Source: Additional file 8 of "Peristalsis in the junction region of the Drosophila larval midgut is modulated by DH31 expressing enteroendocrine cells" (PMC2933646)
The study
The authors look at gut movement in the junction region, between the anterior midgut and the acidic region of the Drosophila larval midgut. They test what a small group of enteroendocrine cells there, which make the peptide hormone DH31, does in it.

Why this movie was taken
It is the ablation case, to be compared with a wild-type movie. The toxin ricin (UAS-ricin) was expressed in these cells with the DJ752-Gal4 driver, switched on by warming the larvae (temperature-sensitive Gal80), to kill them. The midgut was then dissected into insect cell culture medium and mounted under a coverslip raised on clay feet to avoid compression. Single greyscale view, 20x objective; no fluorescent marker is shown. The region is recognised by the remains of muscular tethers, usually torn in dissection. Images were taken at 2 per second and are played at 4 per second. The caption gives 50 s of recording, looped three times, so the picture jumps back at each restart. No clock or scale bar; gut orientation is not stated.

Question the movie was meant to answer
Does the junction region contract when these cells have been ablated, and if so how often and in what way?

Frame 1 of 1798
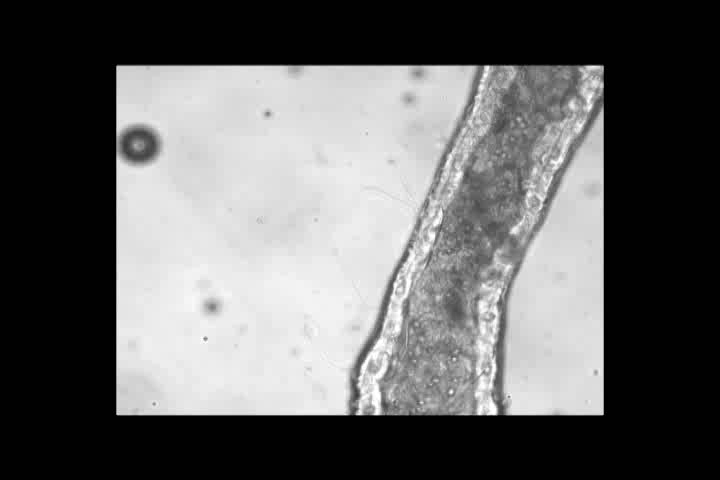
The larval midgut is a one-cell-thick epithelial tube wrapped in circular and longitudinal visceral muscle. Muscle shortening narrows or shortens the tube, mixing and moving food. Here the epithelium forms the pale band along each side, with round profiles that are probably nuclei; the muscle lies in the thin outer rim, and granular contents fill the lumen. A fine line along the luminal face may be the edge of the peritrophic matrix, the chitinous sleeve around the food. The junction is where a thoracic alary-related muscle ties the gut to the body wall (PMC10822924, PMC11584180). The limp fibres trailing from one flank look too thin for that tether and may be tracheal branches. The dark spot interrupting the epithelium of the opposite flank, at the bend, is a better candidate for its attachment.

Insect visceral muscle can contract without central nervous input, and peptides modulate it; in adult flies DH31 from enteroendocrine cells triggers strong visceral contractions (PMC6138423). The local enteroendocrine cells could therefore drive the junction muscle by releasing DH31 over a short distance. Ricin, which stops protein synthesis, should have killed them, so the test is whether the muscle still contracts without that source. Their loss cannot be checked here, as they carry no visible marker.

At this moment the tube looks relaxed: the lumen is open throughout, with no tight ring of constriction. One frame cannot show whether the muscle is active.

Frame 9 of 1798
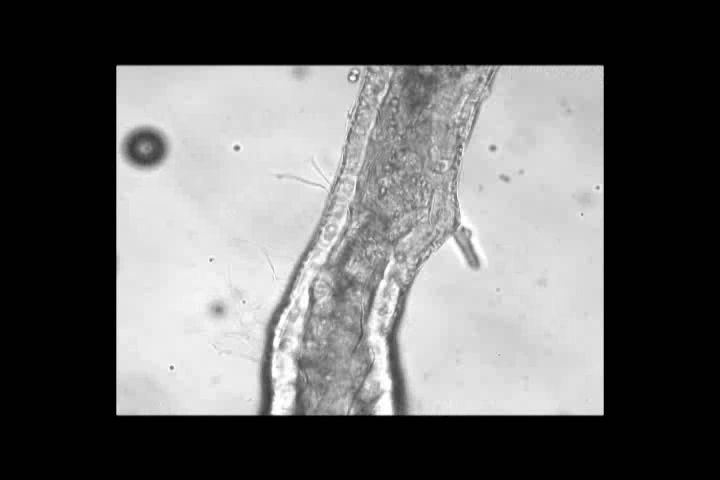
The junction does not contract here. The abrupt change of position is the clip starting its 50 s pass: the opening image belongs to the end of the previous pass, and a faint ghost of it overlaps the new one. It is therefore not a muscle response, and any rhythm without the DH31 cells must be judged from this position onward. Since the restart the wall holds its place, the lumen is open throughout and no travelling constriction forms.

The fine fibres on one flank mark this as the same stretch of gut. The flank opposite them bulges outward and carries a short, stout stump at its apex. This is probably the torn end of the muscular tether, seen here in profile, and it lies where the dark spot interrupted the wall in the opening image. The outward bulge could be the wall shaped by that attachment, which in the intact larva holds the gut in a loop at this point (PMC11584180).

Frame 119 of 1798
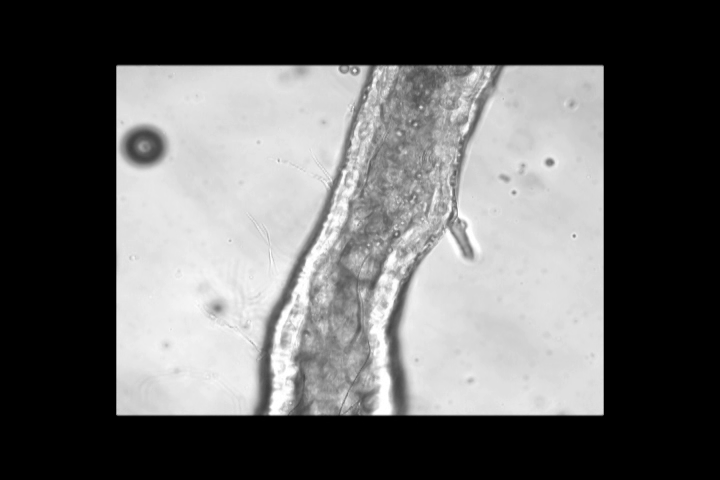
The junction muscle produces no contraction over this stretch, roughly 9 s of recording. No ring of constriction forms or travels, the width near the tether stays steady within a few percent, and the contents keep their arrangement, so neither propulsion nor strong mixing is evident.

The tube does sway, toward the fibre side and back about twice, by some 3–6% of its width, with both flanks and the contents moving together. The medium meanwhile surges back and forth on both flanks, reversing every few seconds and travelling up to a quarter of the tube's width in half a second, many times farther than the gut. The sway is therefore displacement, not squeezing. Contracting gut outside the view could stir the fluid, but so could movement of the preparation. Under the sway, the tethered bulge creeps slightly inward while the gut beyond it shifts a little the other way, smoothing the outline. Flanks and luminal folds also go in and out of focus, so slow tilting or rolling is at least as likely as a weak rise in muscle tone. The longer luminal line may simply have come into focus.

This quiet fits a loss of local DH31 drive, but could equally be a pause between infrequent contractions.

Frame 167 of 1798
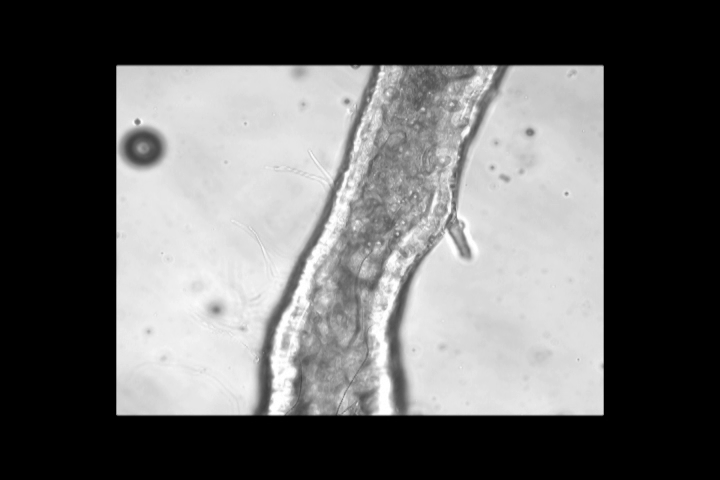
The junction muscle still forms no ring of constriction during these roughly 4 s. Around the tethered bulge and in the gut on one side of it, the wall and luminal folds hold their places and the lumen keeps its width. On the other side, beyond the fine fibres, the tube swings slightly sideways. Both flanks move the same way and carry the contents with them, so the tube bends a little there without squeezing or propelling food.

Longitudinal muscle shortening, here or outside the view, could produce such a bend. However, partway through the interval, loose particles in the medium are displaced much further than the gut, and the fibres and round epithelial profiles come into sharper focus. Fluid flow, tilting or refocusing is therefore the likelier cause, although gut movement outside the view could also have stirred the medium.

The lengthening quiet is consistent with losing a local DH31 stimulus, but infrequent contractions remain possible, and muscle health after dissection is untested here.

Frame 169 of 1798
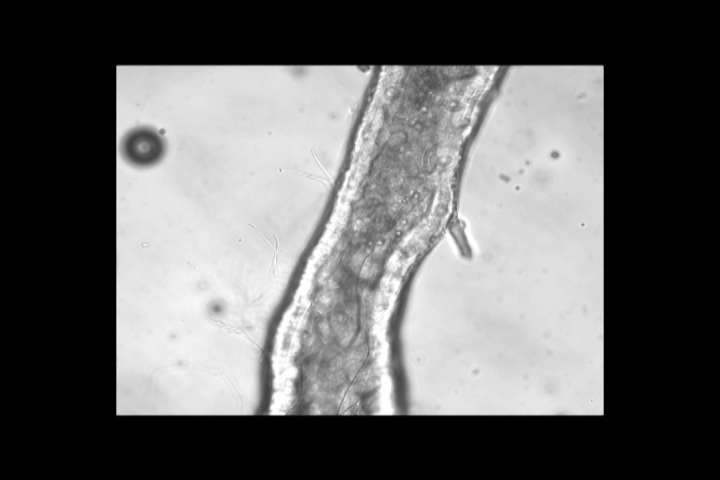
The junction muscle still does not contract in this roughly half-second step. Both flanks, the lumen between them and the tethered bulge keep almost the same shape, and the contents stay in place instead of being squeezed along. The whole visible tube shifts by only about 1% of its width toward its tethered side, continuing the small sideways swing without any narrowing.

The medium moves much more than the gut. Many loose particles on both sides are carried in roughly the same direction, and the free fine fibres swing and change shape, as limp tracheal or torn tissue strands would. Shared flow on both flanks marks another surge of the medium like those before it, possibly nudging the tube passively. A contraction of gut outside the view could have started it, but no wave reaches this segment.

The wall's quiet remains compatible with lost DH31 drive, though half a second says nothing about contraction frequency.

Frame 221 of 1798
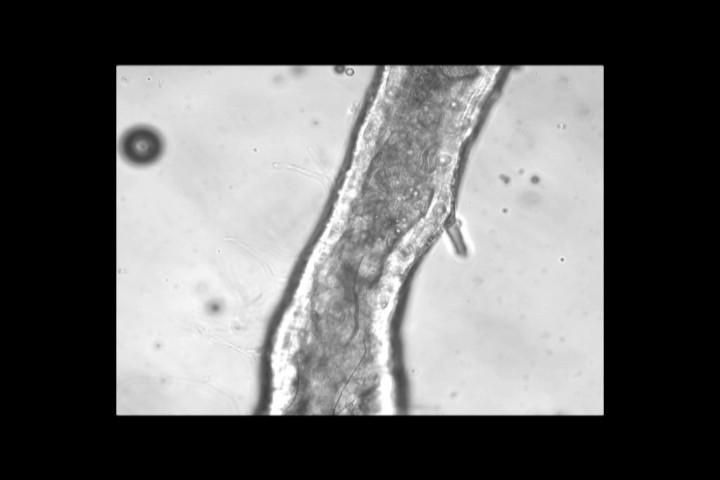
The junction muscle stays quiet through roughly another 4 s. No ring of constriction forms, the lumen keeps its width and the luminal folds keep their arrangement. The gut around the tethered bulge drifts very slightly toward the opposite flank, stump and contents moving together, which is displacement rather than squeezing. The inner fold becomes more distinct mainly through refocusing.

The surrounding medium completes another surge and reverses. Loose particles on both flanks first continue in their earlier direction, slow, then travel back, and the limp fibres bunch up before streaming the other way. Particles that stay put are probably stuck to the glass. The to-and-fro thus persists well beyond the start of the recording. Gut contracting and relaxing outside the view could do this, but so could mechanical disturbance of the preparation. If it is gut, muscle elsewhere remains active while the junction is silent, which would fit a local need for DH31; the frames cannot establish that.

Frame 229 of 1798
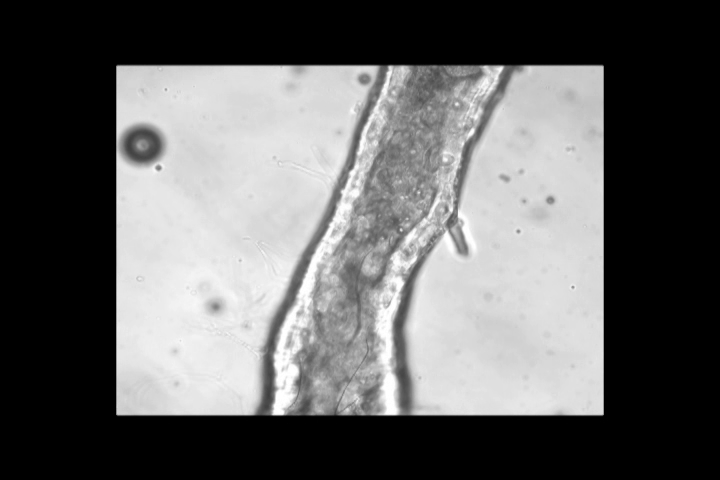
The junction muscle still makes no squeeze in this interval of well under a second. The tube slides toward its tethered side by about 2–3% of its width: both flanks, the inner fold and the luminal contents move together, and the lumen keeps its width. Shortened circular muscle would bring the flanks toward each other, so this is displacement of the tube. The slide continues through both recorded steps, a little slower in the second.

The medium flows in broadly the same direction, and faster. Particles beside both flanks travel several times farther than the gut, and the limp fibres swing toward the wall. The bubble and the out-of-focus particle near the fibres barely move, so the stage is not what moved. Fluid drag probably nudges the tube, although a pull from contracting gut beyond the view could move both.

This adds nothing to support local rhythm; the quiet still fits lost DH31 drive without proving it.

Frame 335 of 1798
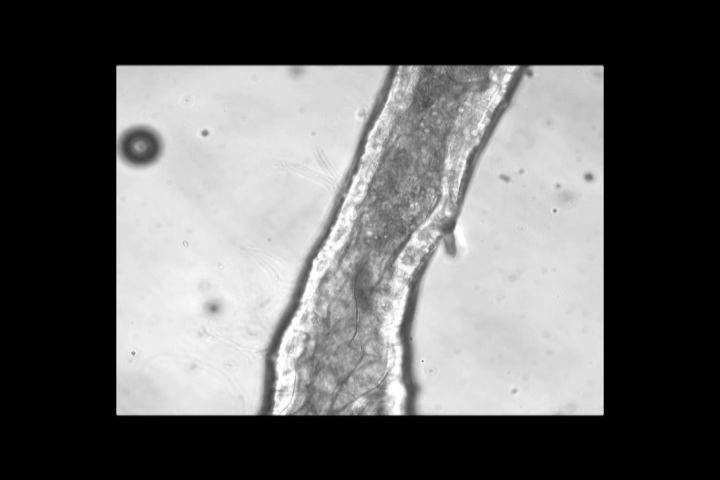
The junction still produces no ring of constriction over these roughly 9 s, but its wall slowly reshapes. The tethered bulge flattens inward while the gut beyond it swings steadily the other way. This straightens the kink and leaves the lumen only slightly narrower at the bulge. The stump foreshortens as it turns, and new luminal folds come into focus as others fade, so the tube is probably rolling or tilting. Slowly rising muscle tone could contribute, but nothing shortens sharply and then relaxes.

The medium, by contrast, goes out and back about twice, roughly every 4 to 5 s: particles on both flanks surge together and return, and the limp fibres repeatedly splay and fall back. The bubble and the out-of-focus particle swing together about twice as well, by some 2–3% of the tube's width, while a particle stuck in another plane stays still. The upper glass therefore probably moves with the surges, running lengthwise against the medium. Rocking of the coverslip could pump the fluid; equally, gut contracting rhythmically outside the view could push both fluid and glass. If gut drives it, the preparation has working muscle elsewhere, and the junction's silence looks more like a local loss of drive.

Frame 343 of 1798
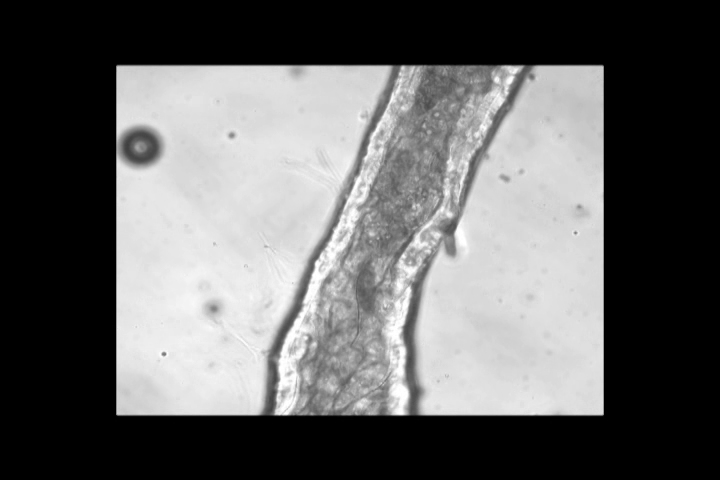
The junction muscle still forms no ring of constriction across about one second. The tube instead swings by about 2% of its width toward its tethered side: both flanks and the luminal contents move together on either side of the bulge, while the stump and its attachment move less. The kink therefore straightens a little more, with at most slight narrowing opposite the stump. The stump may touch the glass or coverslip and act as a pivot, so passive bending explains this better than circular muscle shortening.

The medium starts another surge the same way, carrying particles on both flanks several times farther than the gut and faster in the second half, while the bubble stays put. The flow leads and the wall follows weakly, supporting drag from movement generated elsewhere, perhaps contracting gut outside the view.

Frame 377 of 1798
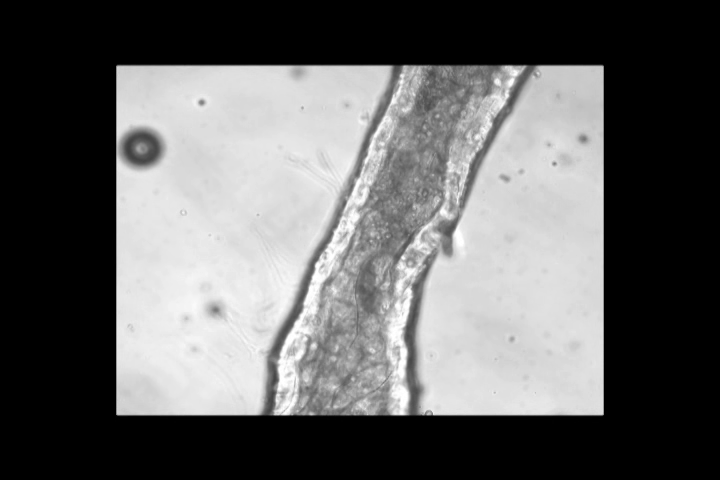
The junction muscle stays quiet through roughly 3 s, at least half a cycle of the surrounding flow. Both flanks end almost where they began, the lumen keeps its width, and no narrowing forms on either side of the stump. The stump shortens a little, its flank's rim broadens, and a rounded fold emerges beside the dark luminal patch. With no squeeze accompanying them, these changes suggest continued slow rolling or refocusing, although minor rearrangement of the contents is possible.

The medium surge soon peaks. Particles on both flanks turn back together, slow, then start toward the tethered side again. They also drift along the gut toward its denser contents, farther on the tethered side, so the flow is not simply to and fro. Contracting gut elsewhere could produce both parts, but a slow current under the raised coverslip could add the drift.

The wall barely follows this reversal, so fluid drag explains less of its slow reshaping than I suggested. If the pulses come from gut, this segment is not joining that rhythm, as expected without local DH31.

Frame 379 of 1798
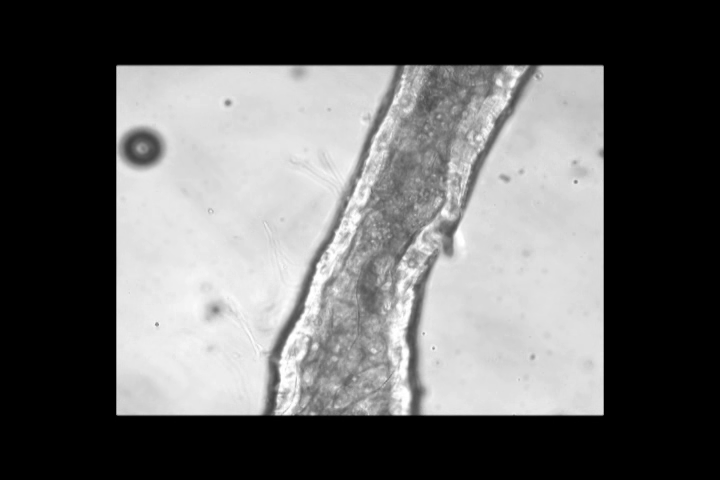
The junction muscle again makes no squeeze in this single recorded step of about half a second. Both flanks, the inner fold and the luminal contents shift slightly together toward the tethered side, most clearly in the gut above the stump, while the stump itself barely moves. The lumen keeps its width, so the tube is pivoting passively at that attachment, with no sign of circular muscle shortening.

The next surge of medium is now fast: particles beside both flanks cover roughly a quarter of the tube's width, many times farther than the gut, and the limp fibres swing toward the wall. Opposite the stump's flank they run straight across, but on the tethered side they also slide lengthwise, away from the denser contents. That reverses the lengthwise drift I described at frame 377, so it was at least partly to and fro and need not be a steady current.

Another pulse in step on both sides fits rhythmic gut movement elsewhere, or rocking of the preparation. Either way the junction does not answer it with a contraction of its own, consistent with lost DH31 drive.

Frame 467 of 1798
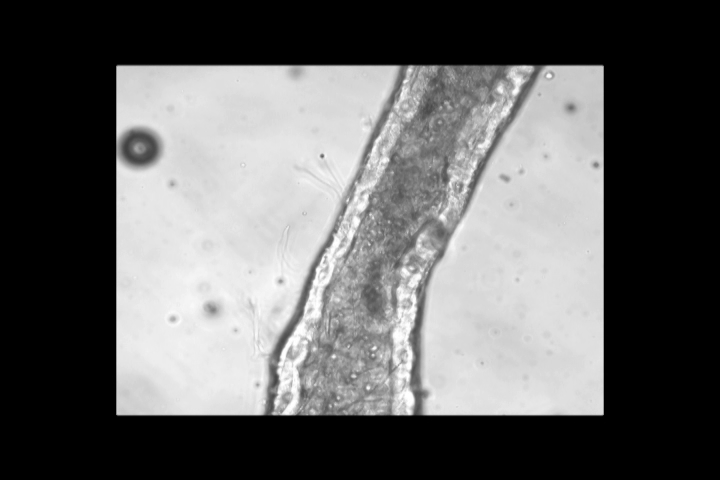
The junction muscle still makes no ring of constriction over roughly 7 s, while the segment rolls slowly about its long axis. The tether stump shortens step by step until it no longer projects, leaving a dark spot over the wall where it was, as expected if it has turned to be seen nearly end-on. Meanwhile its bulge smooths, the fine luminal line fades, and other epithelial profiles and luminal granules come into focus. The lumen stays open, and its dark clump becomes more compact in outline without being carried along.

The medium surges toward the tethered side, returns and surges again, repeating about every 4 s, but the roll progresses in one direction throughout. It is therefore probably settling or release of twist, though slow shortening of muscle on one side could contribute. The stump's turning weakens my idea at frame 343 of it as a fixed pivot. In the last half second the bubble and the out-of-focus particle jump together toward the fibre side by nearly 2% of the tube's width, while a particle stuck near the tethered flank does not, so the coverslip has probably just slipped or been pushed.

More than one further cycle thus passes without a matching squeeze, consistent with lost DH31 drive, although the origin of the surges remains unseen.

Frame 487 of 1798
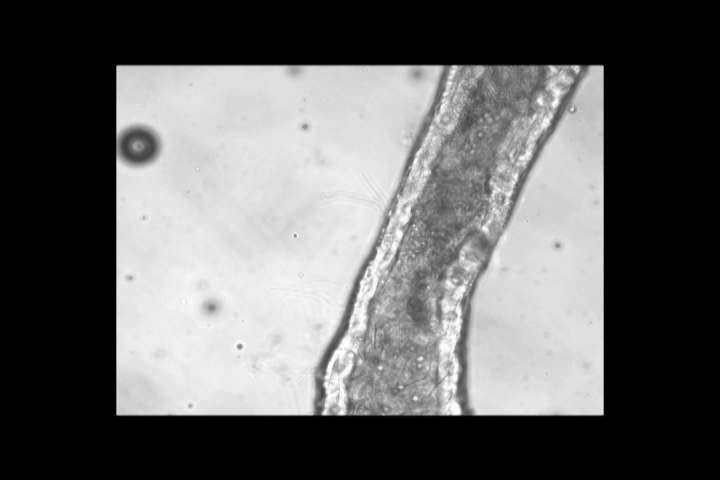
The junction segment is displaced bodily toward its tethered side by more than a third of its width in about 2 s, slowly at first and then faster, and it has not yet returned. Its own muscle is not squeezing: both flanks, the dark luminal clump and the tethered bulge travel together, with a small lengthwise component, while the lumen keeps its width and the bend keeps its angle. The bubble moves far less, so the stage did not shift.

The medium largely runs the other way across the tube. Particles on both flanks move toward the fibre side and also lengthwise, in the same lengthwise sense as the gut, while the limp fibres trail behind the retreating wall. Local drag, which I favoured for the small sideways shifts at frames 229 and 343, therefore cannot explain this larger one. A pull from contracting gut beyond the view could do it, but the jump of the bubble's plane just beforehand makes a slip of the preparation at least as likely. The junction is probably being towed, and still shows no contraction of its own, as expected if DH31 drive is lost.

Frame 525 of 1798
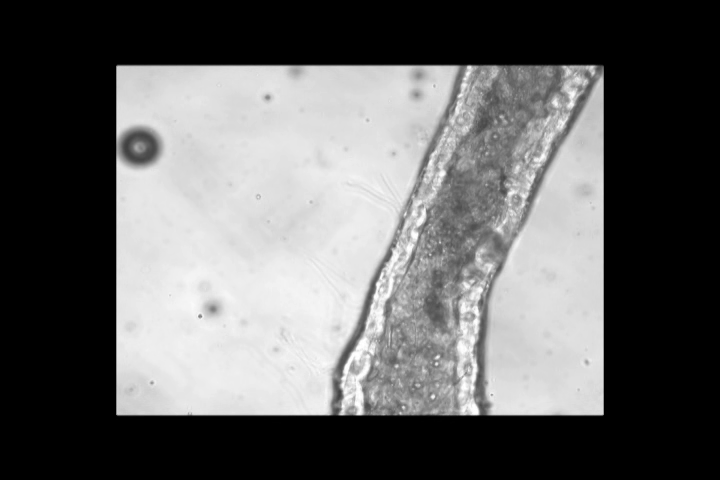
The junction is still being towed toward its tethered side, now at a slow creep: about an eighth to a seventh of its width over roughly 3 s, slowing at first, then steady, with no recoil. Its own muscle adds no squeeze. Both flanks, the dark clump and the cells around the tether spot shift by nearly the same amount, so the lumen keeps its width and the bend its angle.

The medium runs first across the tube toward the fibre side, then turns lengthwise, from the clump toward the tether spot and beyond, and the free fibres swing round with it. The gut keeps creeping the same way throughout, so local flow is not driving it. A brief peristaltic pull should relax. This sustained shift instead suggests slippage of the preparation or lasting tone in gut beyond the view. In the last half second the bubble and the out-of-focus particle jump together again, this time toward the tethered side, so the coverslip has probably moved once more.

More than 43 s of the 50 s recording have passed without a clear junction contraction, which fits loss of its normal drive, though the wild type is needed for comparison.

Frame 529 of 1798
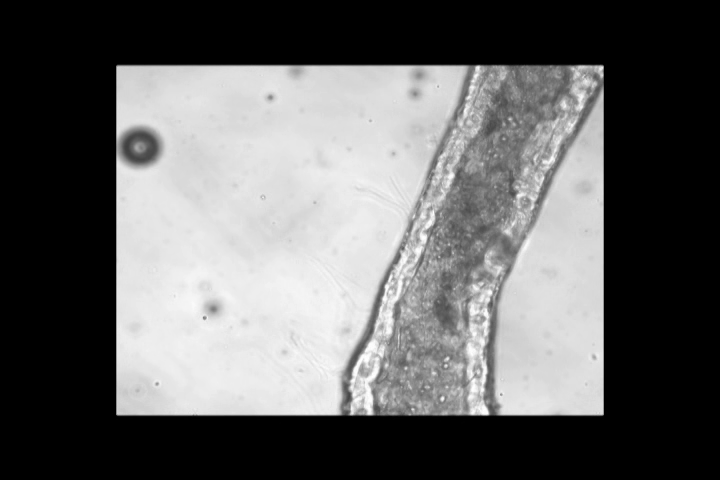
The junction is towed faster again: within one recorded step of about half a second it moves 7–8% of its width toward its tethered side, several times its recent creeping speed, with a small lengthwise component. Its own muscle still makes no squeeze. Both flanks, the dark luminal clump and the cells around the tether spot travel together, so the lumen keeps its width and the bend its angle.

The medium now flows the same way across the tube, but nearby particles move no farther than the gut, and most on the fibre side move only about half as far. The moving gut is therefore more likely dragging the fluid than being dragged by it, the reverse of the small earlier shifts.

Like the first tow, this one comes directly after a jump of the bubble's plane. Jerky slippage as the preparation is disturbed therefore fits well, although an intermittent contraction of gut beyond the view could move both the gut and the coverslip. Either way, the junction moves passively without contracting, consistent with lost local DH31 drive.

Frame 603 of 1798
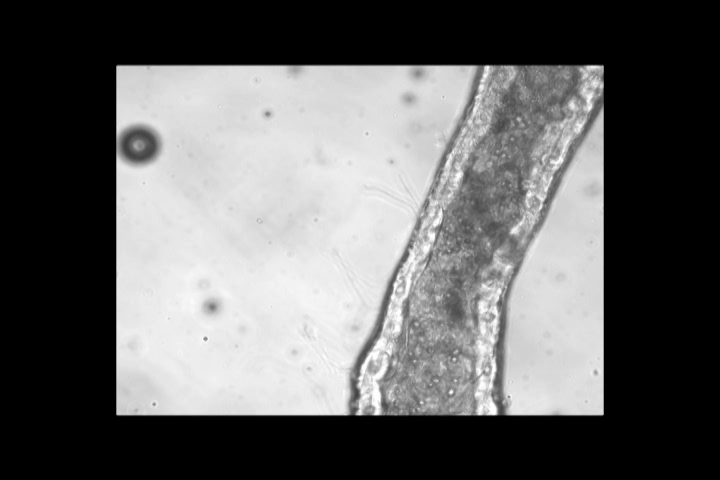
The junction muscle ends this roughly 6 s stretch without a squeeze. Its tow toward the tethered side slows over about 3 s and then stops, leaving the segment shifted by a little under a tenth of its width. Both flanks, the dark clump and the tether spot move together, and the lumen keeps its width.

The gut then holds this position for about 3 s, drifting back by only some 1%. A brief pull from contracting gut should relax, so slippage, or lasting tone beyond the view, fits better. Meanwhile the medium swings away from the fibre-side wall and back, with a net lengthwise shift past both flanks, and the wall does not follow.

This is the end of the 50 s pass, the state that the opening view also showed.

About 50 s have passed without a clear junction contraction. That is consistent with these DH31 cells normally driving it, but neither their loss nor the muscle's health is shown here.

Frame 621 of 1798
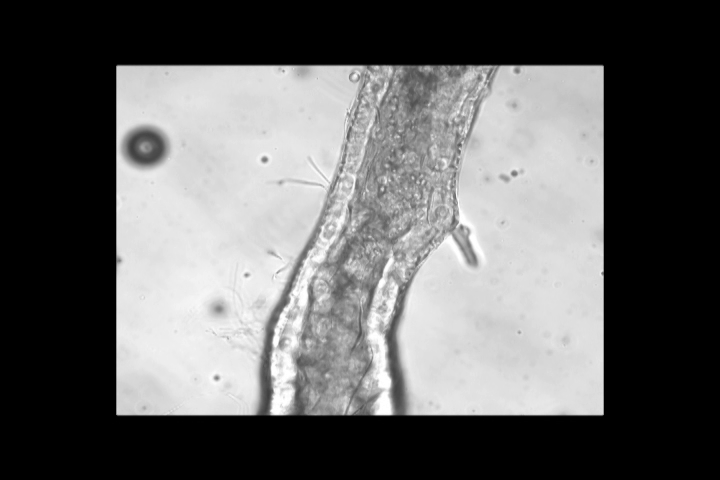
The recording has restarted, so the sudden return of the kink and tether stump is not a muscle response. The full pass is about 50 s, as captioned, and later passes will add no independent evidence.

The join puts the first and last states side by side. Using the fine fibres as landmarks, the junction ends roughly three quarters of a tube width toward its tethered side, straighter and rolled, yet its width there is almost unchanged. The muscle thus left no lasting constriction; a one-way shift without return suits slippage, untwisting or sustained pull from elsewhere better than rhythmic contraction here.

In the roughly 1 s since the restart, the wall and contents stay nearly still while particles on both flanks move toward the tethered side and lengthwise, slowing as they go. That flow again passes without a junction squeeze, consistent with lost DH31 drive.

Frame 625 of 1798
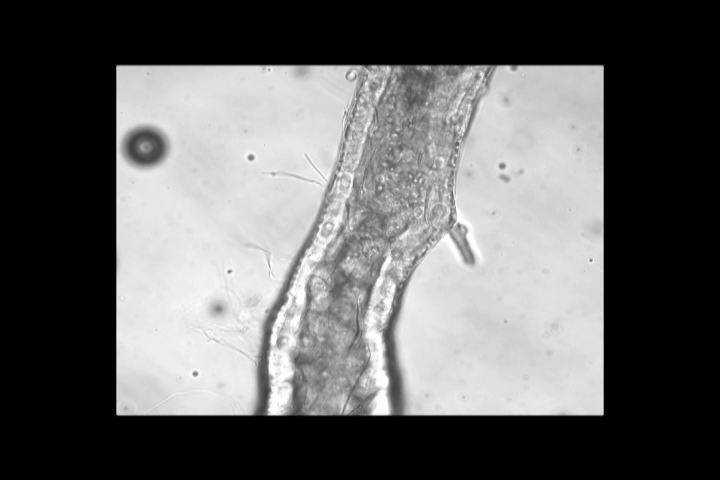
The junction muscle still makes no squeeze in this single recorded step of about half a second. The tube slides by only 2–3% of its width toward its fibre side. Both flanks, the luminal folds, the round epithelial profiles and the tether stump shift by similar amounts, so the lumen keeps its width and the kink its angle.

The medium has reversed since the last view. Particles beside both flanks now travel toward the fibre side, several times farther than the gut, and on the tethered side they also run lengthwise toward the denser contents. The limp fibres stream away from the wall, while the bubble hardly moves. The tube probably drifts with this flow, though a pull from gut beyond the view could move both.

This repeat adds no independent evidence. It does show that the to-and-fro flow is already running in the first two seconds of the recording, so it is not a consequence of the later rolling and towing. The junction does not answer it with a contraction, consistent with lost DH31 drive.

